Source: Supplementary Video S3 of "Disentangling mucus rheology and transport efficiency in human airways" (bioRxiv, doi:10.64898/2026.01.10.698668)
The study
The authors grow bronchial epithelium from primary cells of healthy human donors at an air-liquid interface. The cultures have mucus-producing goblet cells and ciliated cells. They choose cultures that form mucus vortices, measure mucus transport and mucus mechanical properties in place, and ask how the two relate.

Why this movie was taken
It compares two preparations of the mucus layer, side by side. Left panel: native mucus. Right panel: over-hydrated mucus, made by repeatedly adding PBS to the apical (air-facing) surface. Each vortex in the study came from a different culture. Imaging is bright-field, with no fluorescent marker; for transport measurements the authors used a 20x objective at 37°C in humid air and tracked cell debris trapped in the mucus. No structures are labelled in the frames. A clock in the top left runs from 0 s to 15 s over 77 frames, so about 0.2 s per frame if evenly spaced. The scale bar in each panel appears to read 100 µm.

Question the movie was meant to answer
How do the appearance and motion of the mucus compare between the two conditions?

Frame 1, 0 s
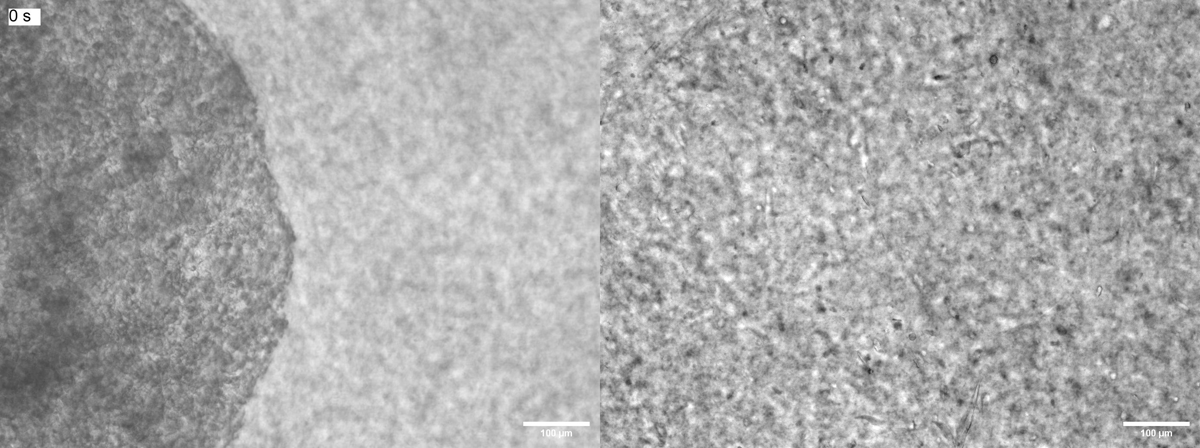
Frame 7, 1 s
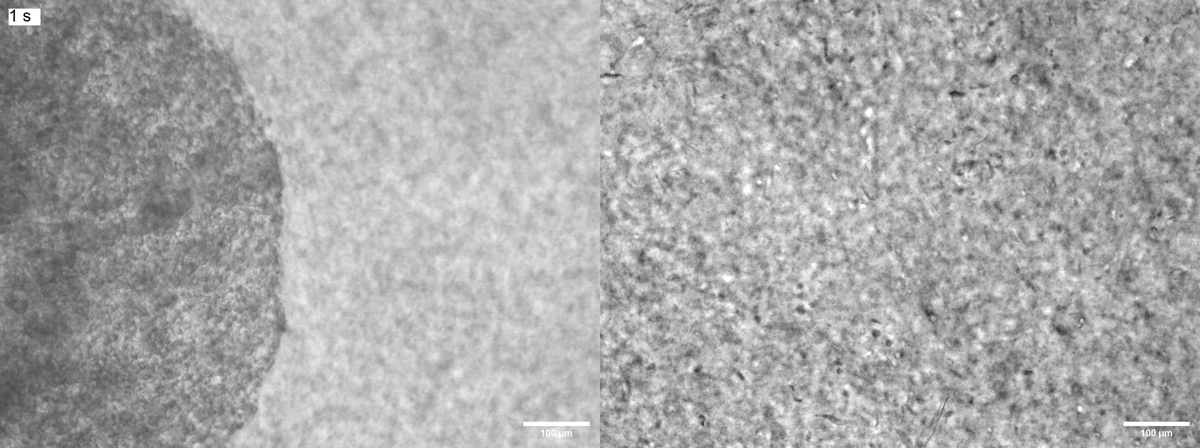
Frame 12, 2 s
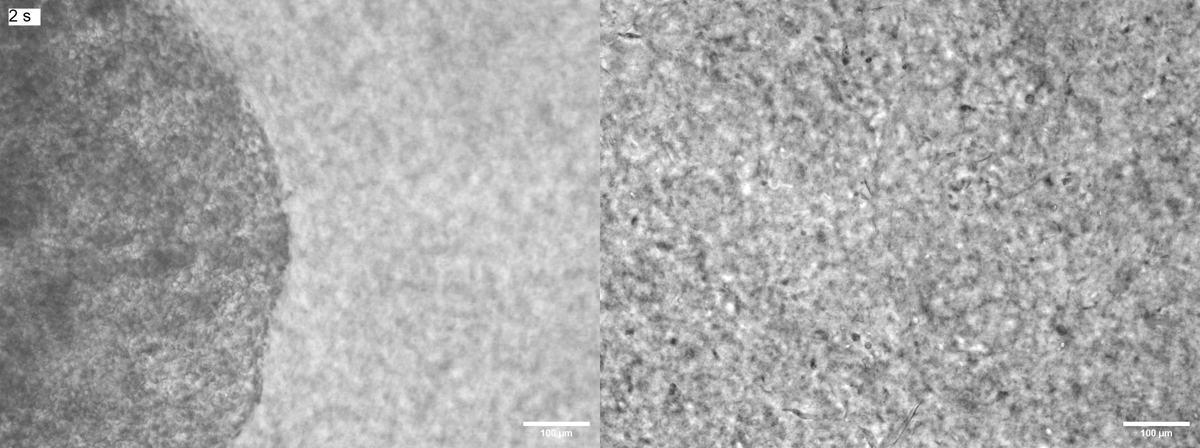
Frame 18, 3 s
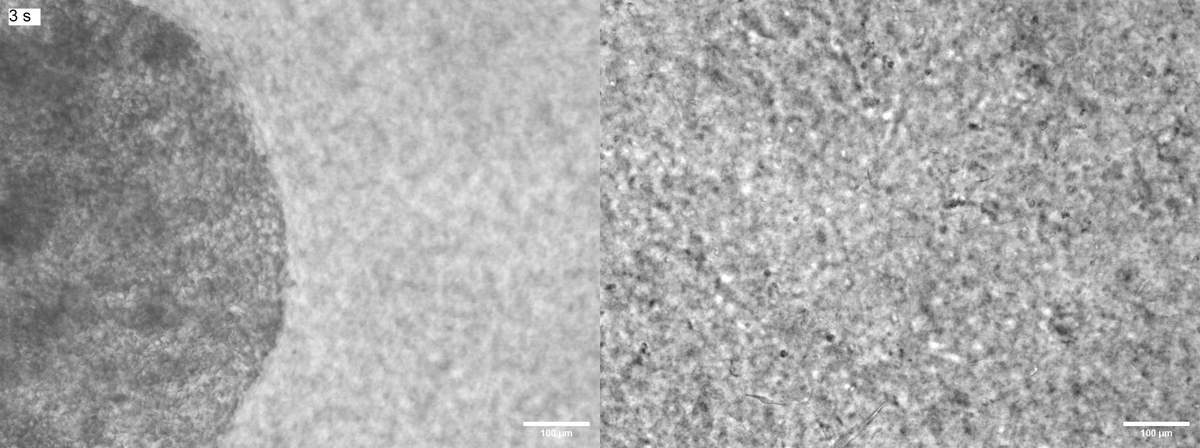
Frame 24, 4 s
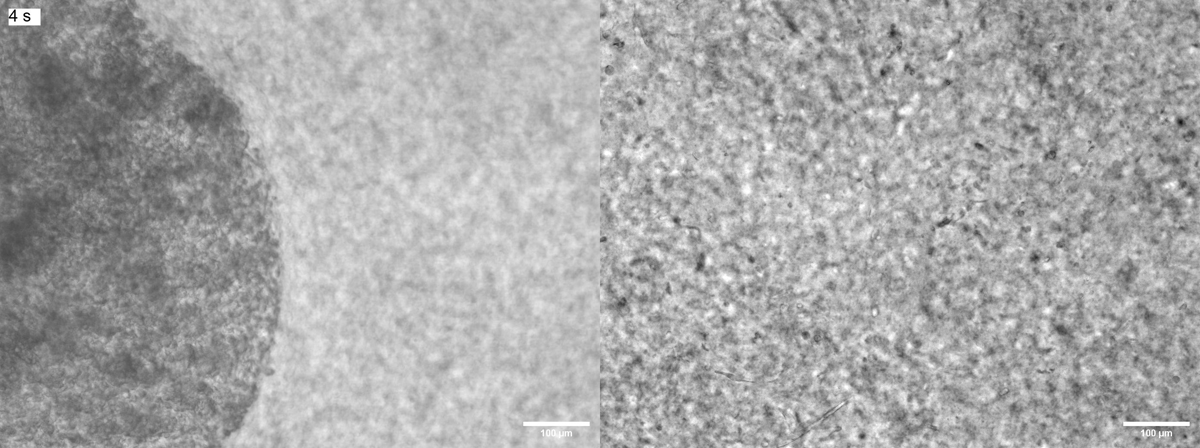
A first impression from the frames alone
Near-uniform average turning in a layer that does not hold its contents in place. Seen: outer debris on both flanks and near the corners turns at about 8° per second, yet debris 100–300 µm apart typically changes separation by about 20% in 15 s. Uniform turning is usually read as a sign of a solid gel. Established: in similar cultures ciliary force can rise with distance from the centre. Inference: the epithelium's beat pattern may impose solid-looking rotation on a liquid, so a rotation profile would say little about mucus stiffness. This bears directly on separating rheology from transport.

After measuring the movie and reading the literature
Over-hydrated mucus turns evenly but deforms inside
In the one over-hydrated airway mucus vortex filmed, the layer turns at nearly the same rate at most distances from its centre, as a solid disc would, yet its debris keeps drifting apart, while two native vortices stay much closer to rigid.

Two things are missing. Ciliary drive under this vortex cannot be mapped at 5 frames/s, and the mucin-reduction test needs a new experiment. What follows establishes motion, not its cause, in one over-hydrated vortex.

When a mucus vortex turns at one rate at every radius, it is natural to call the mucus a solid disc. The over-hydrated panel of Video S3 shows that this can mislead. Its median turning rate stays within 7.8–8.4° per second in all five rings beyond 120 µm, in both halves of the movie. Tracks agree beyond 180 µm, but debris nearer the centre turns faster, so the profile is flat only outside the core. Yet debris 100–300 µm apart changes separation by 4.7% in 3 s, 10.8% in 10 s and 15.8% in 14.6 s, against 0.2–0.5% for synthetic rigid rotation. The first reader's figure of 20% is a little high.

Native mucus gives the contrast. With images rotated back and radii matched, the over-hydrated layer has moved non-rigidly by 15.3 µm after 16° of turn, the native vortex of S2 by 2.4 µm after 16°, and the native panel by 0.7 µm after 15°. S2 is thus not perfectly rigid. I compare per degree because the native panel plays faster than any native value in Fig. 2D. One culture against two cannot separate hydration from culture differences.

Part of the non-rigid motion stays put while mucus turns above it. For lags of 6–12 s the laboratory-fixed pattern beats the mucus-carried pattern in 10 of 10 window pairs; synthetic rigid rotation gives the reverse in 15 of 15. At 4 s the score is only 3 of 5, so some of it travels with the mucus. A bed-fixed drive fits; that the drive is cilia is inference. Some depth shear is likely, and a soft solid that recovers after a full turn is not excluded.

Khelloufi 2018 already found force rising with radius and swirling beads in PBS, but read constant turning as rigid motion. The source paper says debris shows no relative motion, citing a native movie, and applies v = ωr to all 11 vortices. This movie contradicts the first and agrees with the second outside the core, so the flow-rate metric is not undermined. Its bead data already make this mucus viscoelastic. What is left is a modest caution: in this vortex, pair strain reveals softness that the turning profile hides. A movie longer than 45 s and a beat map would decide.

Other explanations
1. Soft solid strained and restored as it turns over a fixed uneven bed (0.2). For: the fixed residual pattern. Against: separations grow without levelling off. Deciding test, strain over a full 45 s turn, cannot be run on a 15 s movie. Orbit periods rising from about 40 to 45 s outward would accumulate shear, but they come from an interpolated field whose centre is unreliable.
2. Debris at different depths moving at different speeds (contributes, 0.4; sole cause, 0.1). For: over-hydrated layers are 90–150 µm thick, and speed varies with depth in airway cultures; debris deviates from the interpolated mean flow by 14 px at 6 s. Against: relative displacement over 2 s falls from 14.3 µm at 200–300 µm apart to 3.6 µm at 5–20 µm. The 3.6 µm left is above the 0.6 µm floor, so depth shear or linking errors remain. No z-stack, so untested.
3. Tracking or matching noise (<0.03): 0.2–0.5% and 0.0 µm on synthetic rigid rotation.
4. Drift or a misplaced centre (<0.03): pair distances need no centre; the rotate-back test removes a rigid fit.
5. Velocimetry bias fixed to the frame: tested and too small.
6. Native clock: the native panel plays at 12.2°/s = 0.21 rad/s, while no native value in Fig. 2D exceeds about 0.045. Cause unknown; I compare per degree turned.
7. Culture difference rather than hydration: one over-hydrated and two native vortices cannot separate these.

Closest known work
PMC5799192 (Khelloufi 2018; opened, passages): nearest. Same: constant angular velocity, propulsive force rising linearly with radius, and beads in PBS swirling on washed cultures, so both a shaped drive and swirls without a gel are known. Different: constant ω is read as rigid-body motion, 'not radially sheared'; no pair strain or ω(r) for the PBS beads in the passages read.
PMC4975472 (2016 model; opened, passages): velocity approximately linear in radius, u = ωr imposed at the bed, even for a Newtonian fluid. Different: no measured internal strain.
PMC7242329 (Gsell 2020; opened, passages): a fluid model gives swirls. Different: no strain or ω(r) test.
PMC13635642 (THG 2026; opened, passages): debris speed varies with depth. Different: not a vortex with uniform mean turning.
Left as new: measured pair strain inside one vortex with a flat ω(r), against two native vortices, and a part of it fixed to the bed.
Matsui 1998 and later rotating-culture studies were not retrievable; they may already contain this.

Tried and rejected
Predicting pair separations from the interpolated mean flow: r = 0.55 at 6 s, 0.33 at 10 s, 0.06 at 14.8 s; a steady mean field does not explain the strain at long times. Whole-annulus correlation after rotating back falls to 0.05–0.19 in 1 s: too sensitive to small shifts. Native-panel debris tracks: only 17 long ones, so patch matching was used. S2 residual/speed of 6–16%, similar to the 7–9% of the over-hydrated panel, counts against a contrast on that measure; motion per frame there is sub-pixel, so I rely on the rotate-back test. S5 t0 and 3 h panels: matched rotation falls at longer lag, a lock on static background. Ciliary map: not possible.

